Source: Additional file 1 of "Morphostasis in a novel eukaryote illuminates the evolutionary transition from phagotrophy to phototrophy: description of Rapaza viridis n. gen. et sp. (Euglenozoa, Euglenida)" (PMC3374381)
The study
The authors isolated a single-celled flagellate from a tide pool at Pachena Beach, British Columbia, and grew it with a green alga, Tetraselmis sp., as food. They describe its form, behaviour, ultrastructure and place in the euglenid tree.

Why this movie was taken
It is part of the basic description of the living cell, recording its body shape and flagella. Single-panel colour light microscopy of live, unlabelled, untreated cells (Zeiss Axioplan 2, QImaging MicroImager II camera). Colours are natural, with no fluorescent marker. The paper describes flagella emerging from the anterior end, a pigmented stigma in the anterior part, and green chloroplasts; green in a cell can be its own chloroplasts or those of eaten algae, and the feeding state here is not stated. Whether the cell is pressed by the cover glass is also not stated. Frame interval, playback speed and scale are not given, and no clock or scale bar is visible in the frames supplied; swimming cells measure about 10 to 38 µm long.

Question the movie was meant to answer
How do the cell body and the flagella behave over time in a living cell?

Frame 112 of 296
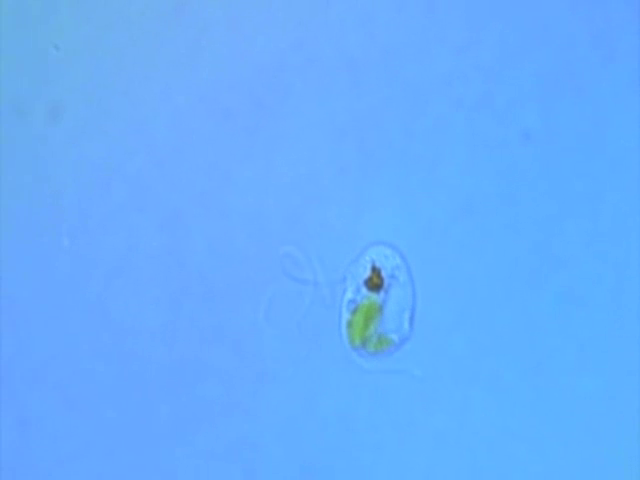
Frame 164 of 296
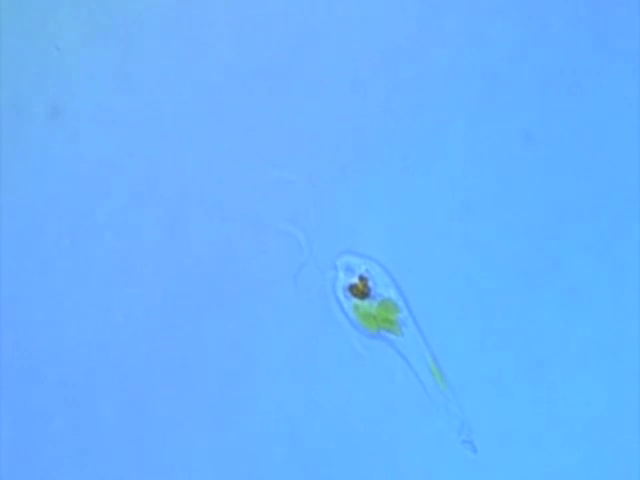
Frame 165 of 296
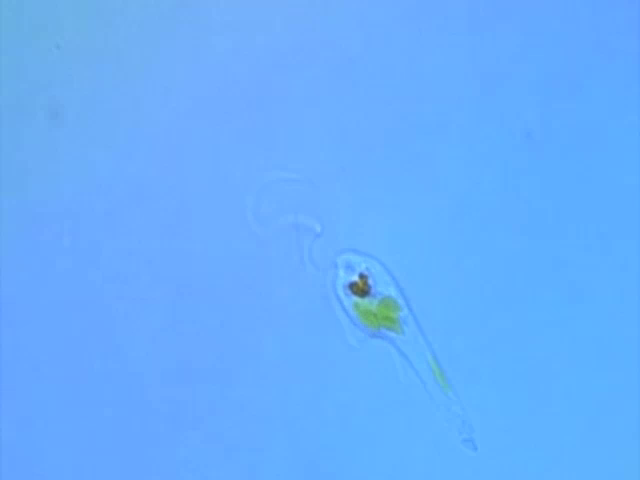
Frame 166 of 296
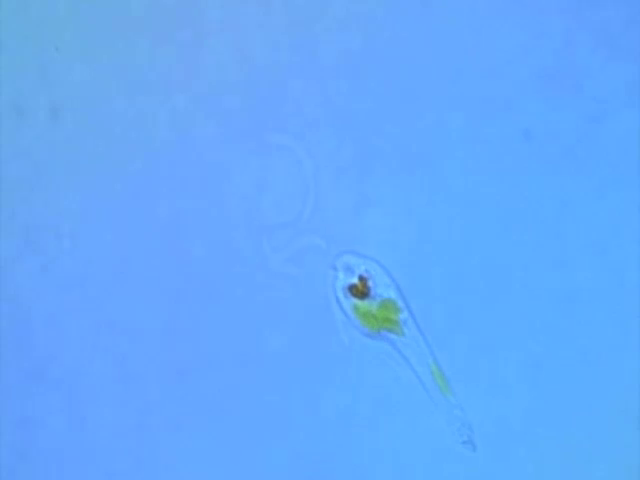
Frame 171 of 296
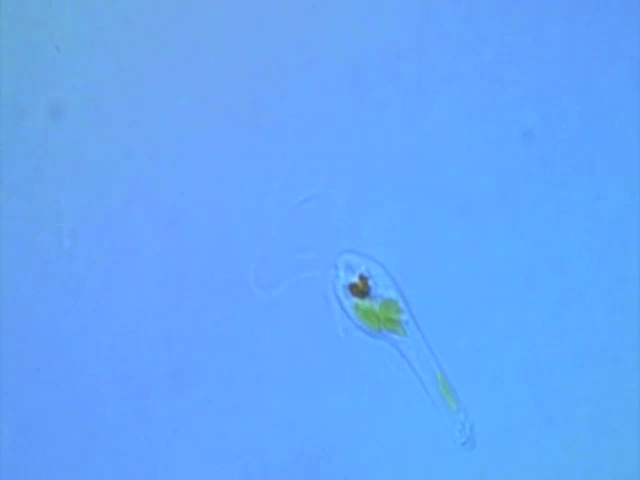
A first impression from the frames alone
Contents and surface landmarks disagree between the two ovals: the organelle order is reversed while the flagellar exit and tail corner keep their sides. In the first oval (112) the stigma lies near the front and the main chlorophyll-bearing mass lies behind it, on the flagellar side. In the second (279-285) that mass fills the anterior dome on the side away from the flagella and the stigma lies behind its front edge. Yet in both ovals the flagella leave from the same side of the projected cell, and the new tail corner appears on the opposite side of the rear (119, 285). A rigid half-turn about the long axis should swap all of these together. The body therefore does not return to the same state when it returns to the same outline. Inference: the cytoplasm is churned or turned inside the pellicle, or the pellicle twists as helical strips slide. An oblique tilt plus partial roll could still mimic this.

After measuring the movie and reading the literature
Same oval outline, different arrangement inside the cell
In one filmed cell, a squirming single-celled flagellate rounds up twice into a similar oval, but its eyespot and green bodies lie differently the second time, most likely because the soft body was reshaped and partly turned over, although which of these dominates could not be tested.

Cause cannot be tested here: the record is one cell, two compact ovals, one focal plane and no visible pellicle strips.

What is seen is clear. Rapaza viridis rounds up, stretches and rounds up again by euglenoid movement. In the first oval the green bodies lie 47 px behind the stigma, slightly towards the flagellar side; in the second they lie 17 px ahead of it and 33 px to the other side. No in-plane flip aligns the ovals. In both, the flagella leave on the left and the tail corner forms lower right. The exit does not keep its level, however: it moves from about 35% to about 9% of the length behind the dome. The dome is a bulge that slid forward past the flagellar base.

The order changes continuously as the cell deforms. In the first contraction the bulge holds clear cytoplasm and green reaches the tail tip; in the second the green lies in the bulge and the tail is clear. The bulge then carries the green past the stigma, crossing at frame 255. Green extends further back along the body axis in the first contraction (0.93-0.94 against 0.74-0.76), but its mean position is the same and, allowing for hand-reading error, the ranges nearly touch or overlap. This supports internal shift only moderately.

A partial turn is likely too. The stigma narrows and switches brightness in both contractions, and in TEM it is an arc on one side of the flagellar pocket, which a turn could show edge-on. Green edges stayed sharp at the first switch, so whole-image defocus is not the cause; at the second the stigma itself lost sharpness, so a depth effect remains possible. A rigid roll with tilt fits five landmarks to 7.4 px under realistic limits, close to reading error, and is disfavoured rather than excluded.

The other movie does not repeat the effect. In a feeding cell, 11 of 11 neighbouring compact stages keep a recognisable layout (correlation 0.71-0.92), although it drifts to 0.52 over the series and changes when the cell turns over. Churning at every cycle is therefore not a general habit, though that cell is full of prey.

The paper notes cover-glass pressure and transport of prey by metaboly, and Figure 1A shows differing organelle positions without comment. I found no comparison between cycles. The observation stands for this one cell; an ordinary mix of deformation and partial turning explains it best.

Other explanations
1. Rigid roll plus oblique tilt (about 15%). Five-landmark two-view fit: 2.5 px rms, but with an 82-degree in-plane turn that the outlines do not show; with in-plane turn and tilt held to 30 degrees, 7.4 px with both at their limits. Jitter of 6 px on the looser fit gave 2.3-7.3 px. Disfavoured, not excluded; the test has as many unknowns as constraints. Against: the cell elongates between the ovals and the order changes while the outline deforms.
2. Contents moved inside a non-rolling pellicle (about 12%), the first reader's first mechanism. For: flagella and tail corner keep their sides in 2 of 2 ovals. Against as a habit: 11 of 11 neighbouring compact stages in file 2 keep their layout, though that cell is packed with prey.
3. Helical twist of the pellicle carrying the front round (about 10%), the first reader's second mechanism. Fits helical strips (Figure 2); untestable here.
4. Focus or segmentation artefact (about 3%). Both organelles are clear in both ovals and the positional difference is tens of pixels. Focus does affect the stigma brightness evidence.

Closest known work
Nearest: PMC3374381 (opened in passages), the source paper. Same movie; it reports strip-sliding euglenoid movement and transport of swallowed prey by it. Left over: the comparison of organelle order between two ovals of one cell.
PMC6283989, EuMoBot (opened in passages): states that sliding strips produce the giant shape changes and measures outlines; in the passages read, organelles are not followed.
PMC11377499, Eutreptiella review (opened in passages): mentions metabolic movement, stigma and chloroplasts, not their relative motion.
Searches 14, 16, 18, 19, 25, 26 and 34 returned no paper that, by title and opening, tracks organelles through metaboly cycles. Classic euglenid papers and mechanical models are poorly covered there, so this absence is weak evidence.

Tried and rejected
- Automatic body outline failed on the transparent cell; flagellar exit and tail were read by hand.
- First stigma threshold missed it late in the movie; replaced by a red/green ratio to background.
- In-plane flips and turns of one oval onto the other: no match.
- Rigid two-view fit: about 1% of permuted landmark sets fit as well, but with realistic limits the result is borderline.
- Axial redistribution before compaction: rear extent differs, mean position does not, and error ranges nearly touch or overlap. Downgraded from decisive to moderate.
- Focus check on the stigma switch: whole-image defocus not supported, stigma depth change not excluded.
- Movie 2 as repeat: negative. It is an imperfect control (another cell, feeding, speeded up). The correlation of frame 23 with 621 (0.52) is little above its mirrored value (0.41), so its layout is kept between neighbouring cycles, not indefinitely.
- Pellicle strips: none resolved, so twist could not be tested.

